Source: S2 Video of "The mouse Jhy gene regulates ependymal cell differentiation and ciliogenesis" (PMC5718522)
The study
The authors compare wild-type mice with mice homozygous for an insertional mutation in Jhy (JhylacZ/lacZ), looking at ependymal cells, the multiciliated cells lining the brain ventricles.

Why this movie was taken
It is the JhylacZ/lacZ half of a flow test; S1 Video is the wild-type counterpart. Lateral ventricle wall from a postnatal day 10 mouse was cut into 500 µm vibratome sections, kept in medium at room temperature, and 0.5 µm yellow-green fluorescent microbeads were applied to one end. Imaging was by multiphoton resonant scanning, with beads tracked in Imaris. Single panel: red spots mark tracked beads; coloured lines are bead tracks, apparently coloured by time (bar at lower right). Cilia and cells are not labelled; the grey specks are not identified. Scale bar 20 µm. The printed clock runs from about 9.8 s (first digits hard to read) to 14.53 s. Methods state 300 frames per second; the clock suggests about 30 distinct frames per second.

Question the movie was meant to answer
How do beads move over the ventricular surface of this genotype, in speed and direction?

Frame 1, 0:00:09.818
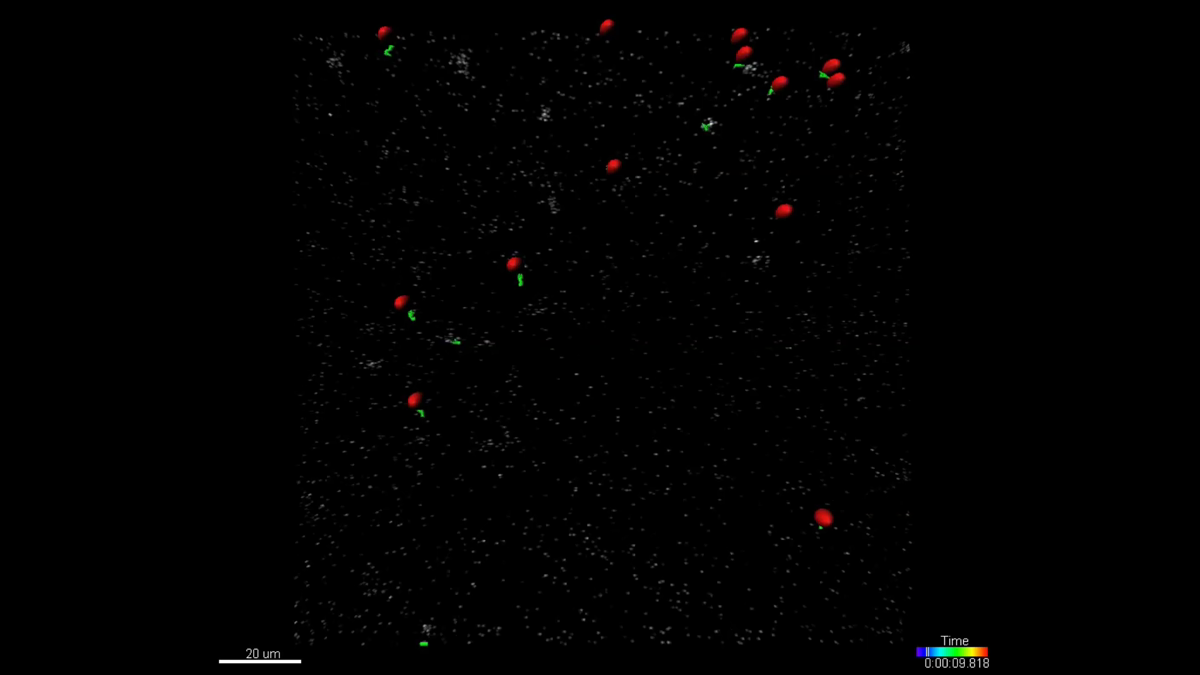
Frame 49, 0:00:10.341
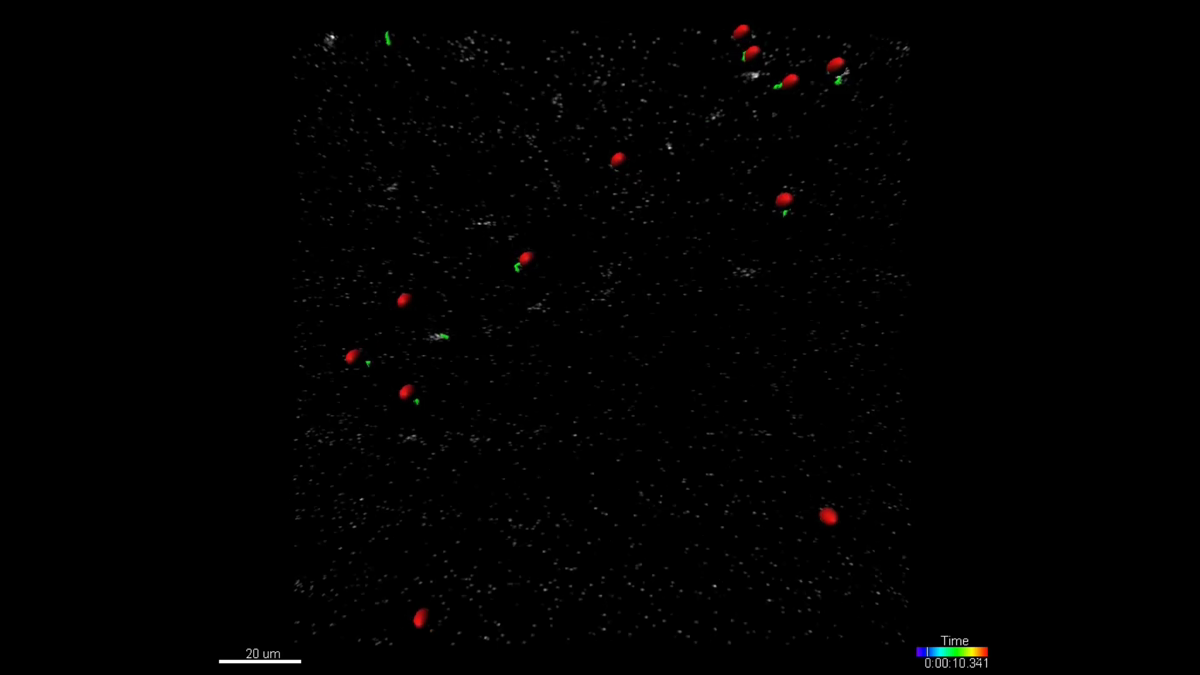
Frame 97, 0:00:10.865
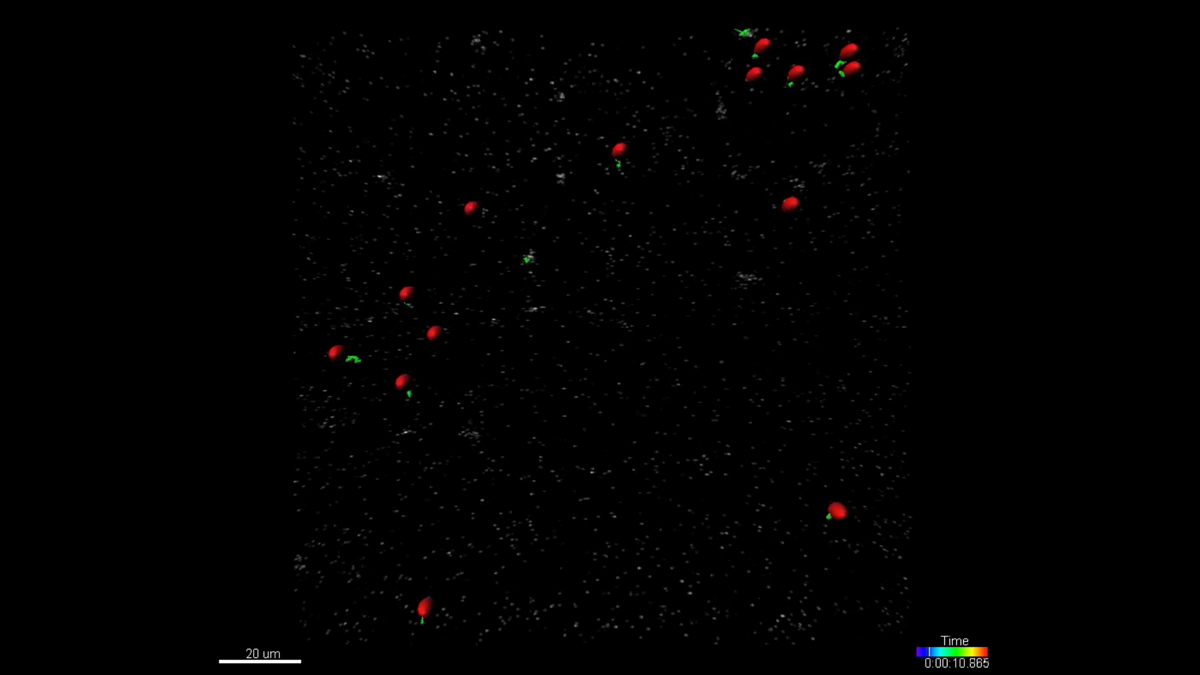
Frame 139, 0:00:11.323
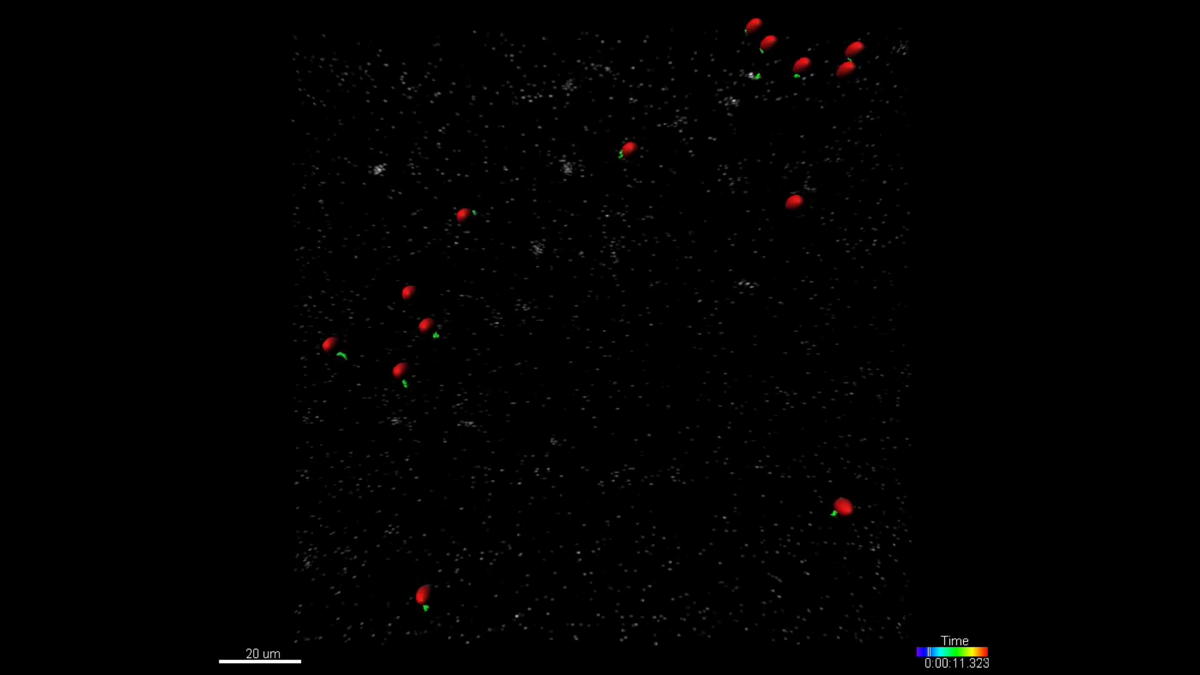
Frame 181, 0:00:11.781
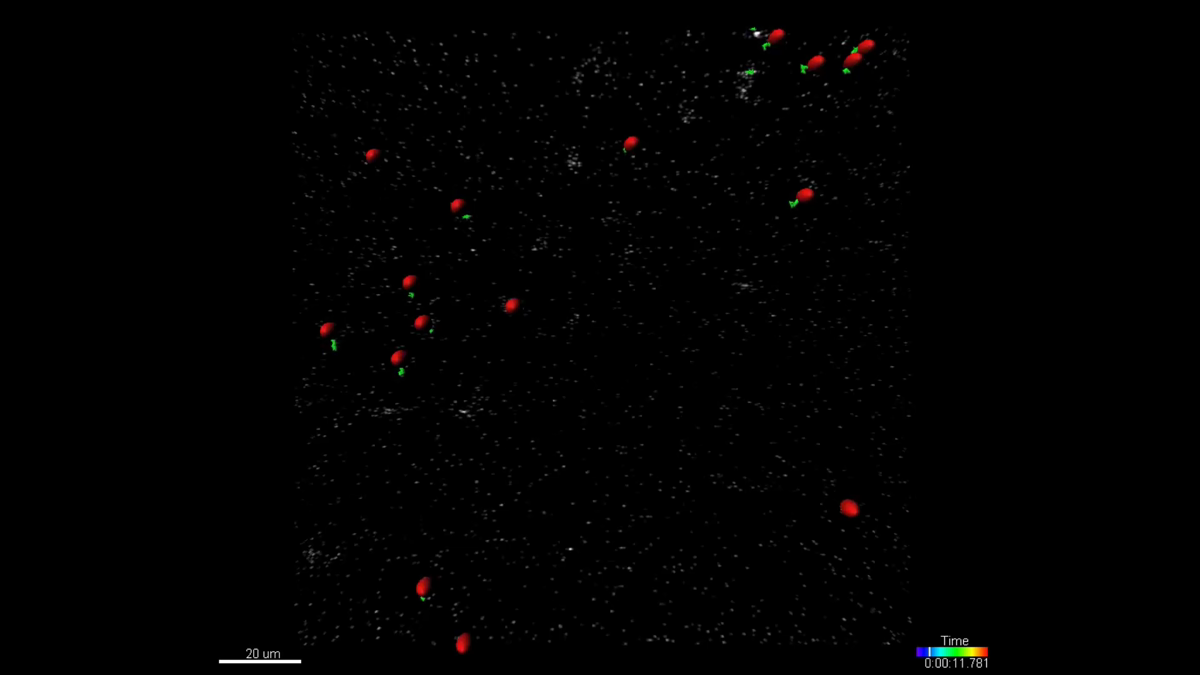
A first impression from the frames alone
The counter-flow bead seems to retreat through the whole movie, starting about 2 s before it is first marked. The notes start this retreat at about 11.9 s. In the earlier sheets a dim grey patch already lies on the same line, in or near frames 1, 13, 38, 87, 97, 112, 124, 136, 139, 149, 161, 173, 181 and 186. It leads to where the marker appears at frame 198. If it is the same bead, it has moved roughly 15 µm against the main drift in about 4.7 s, near 3 µm/s, with no lasting return. Diffusion of a 0.5 µm bead would give about 2.5-3 µm over that time. The reverse motion would then be a steady stream lasting the whole recording rather than a late excursion. That the patch and bead are the same object is inference; the marked part from frame 198 is direct.

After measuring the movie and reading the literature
Beads drifting backward within a weak mutant flow
In one film of brain-ventricle tissue from a Jhy-mutant mouse, a tracer bead moves about 16.5 µm against its neighbours over the whole 4.9 seconds, including two seconds before the software marked it, and four other beads also drift backward; what drives them is untested.

What cannot be tested comes first: this is one mutant film with no depth stack, no labelled cilia and no immotile control. The cause of the backward motion is therefore open, and nothing here compares genotypes statistically.

What is seen is clear. In the wild-type film 39 of 39 tracks share one heading. In the Jhy-mutant film the flow is slow and varied, and the first reader's retreating bead is real from the first image. The grey patch is visible in all eight sampled crops before marking, and the marker lands on it. Forward and backward tracks agree to within 0.5 µm, on a spot at least four times brighter than the median background tracker holds. The bead moves 16.5 µm down-left in 4.9 s, 5.7 µm of it unmarked. None of 20,000 simulated Brownian beads went as far. Neighbours travel up-right at the same time, which excludes drift. The reader's proposed test, linear versus square-root growth, favours linear but is weak: most Brownian paths do the same. The near-pause in the second quarter is compatible with steady drift, in 9% of simulations.

Five of 38 tracks form a down-left group, but only three are individually beyond diffusion after allowing for the number of tracks, and one of those runs mostly left. So 'a few beads' is justified, 'a stream' is not.

How can opposite motions coexist? One clue is bead shape. All five reverse beads look horizontally stretched, while eight of ten up-right beads do not, as if they sat on different sides of focus; position does not predict shape (13 of 24). But eight of nine up-left beads, which move forward, are stretched too. Shape therefore does not separate forward from reverse generally, and for the reported bead no shape-measured up-right neighbour lies within 29 µm. Depth layering is a possibility at about 45%; in-plane eddies over disordered cilia, or passive return flow in the dish, remain live.

The paper reports 'no consistent directionality'. Fig 7B has a down-left arrow chain where this bead's track maps, although its beads match no movie frame and its scale bar disagrees with the film. Figs 8 and 9 show disturbed basal body patches and scattered basal feet, which could underlie local misdirection but were not measured in this explant. Locally differing flows in lateral ventricle explants are known (PMC11870595), as are opposed streams in the third ventricle (PMC7017332).

What is left as new is small: a persistent counter-moving bead in this mutant, followed before it was marked. A depth-resolved recording with a fixed-tissue control would decide the rest.

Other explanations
1. In-plane eddy or mosaic over misoriented or weak cilia (about 35%). For: 3 of 5 reverse beads are 20 µm or more from any shape-measured up-right track, so the plane can hold both; scattered basal feet (Fig 9D); known local microflows. Against: opposite tracks about 6 µm apart at (606,166), a weak pair. Cilia not visible.
2. Passive return or convective flow in the dish, not locally ciliary (about 20%; could also drive depth layering). No immotile control.
These concern geometry and cause and overlap with the depth reading.
3. Brownian motion of the reported bead (<1%): 0 of 20,000 simulations. For two companions it remains possible (p about 0.007 before correction).
4. Tissue or stage drift (<2%): simultaneous opposite motion.
5. Different beads joined (<2%): two tracks agree to 0.49 µm.
6. Marker artefact (<2%): path seen in unmarked grey pixels.

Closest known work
Nearest: PMC11870595 (preprint, opened, passages): lateral ventricle explants with beads have local microflows deviating from the main stream, neighbouring domains differing in direction; nNOS knockouts show chaotic short tracks. Same: wall, method, locally differing directions. Differs: genotype, cilia imaged. Left as new here: a persistent slow counter-moving bead in the Jhy mutant, followed before its marker, and an unproven hint of depth.
PMC7017332 (review, opened, passages): directly opposing third-ventricle streams and whirls with opposite cilia beating. Differs: wild type, region, hundreds of µm/s.
PMC7616087 (opened, passages): Xenopus cilia bundles as active vortices; tissue and scale differ.
PMC5510807 (opened, one passage): airway micro-beads; no counterflow in the passage returned.
PMC5607290, PMC8008965, PMC9368351: openings seen in search results only, not opened; no matching counterflow there.

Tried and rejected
Rejected for the reported bead: noise patch, different bead, drift, diffusion, marker artefact.
Went against my reading or proved uninformative: linear-versus-square-root fit (62% of Brownian paths favour linear); two of five reverse tracks not significant after correction; horizontal stretch common among forward up-left beads; one candidate reverse track changed sign between; null-tracker distance useless (median 16 µm); Fig 7B bead matching failed; a round one-width fit did not separate groups clearly. An earlier run of the null test crashed and was redone.
Side measure: marked-bead step speed averages 13.5 µm/s but median net speed of 21 long tracks is 3.9 µm/s, so the paper's 16 µm/s may include Brownian and localisation jitter; not pursued.

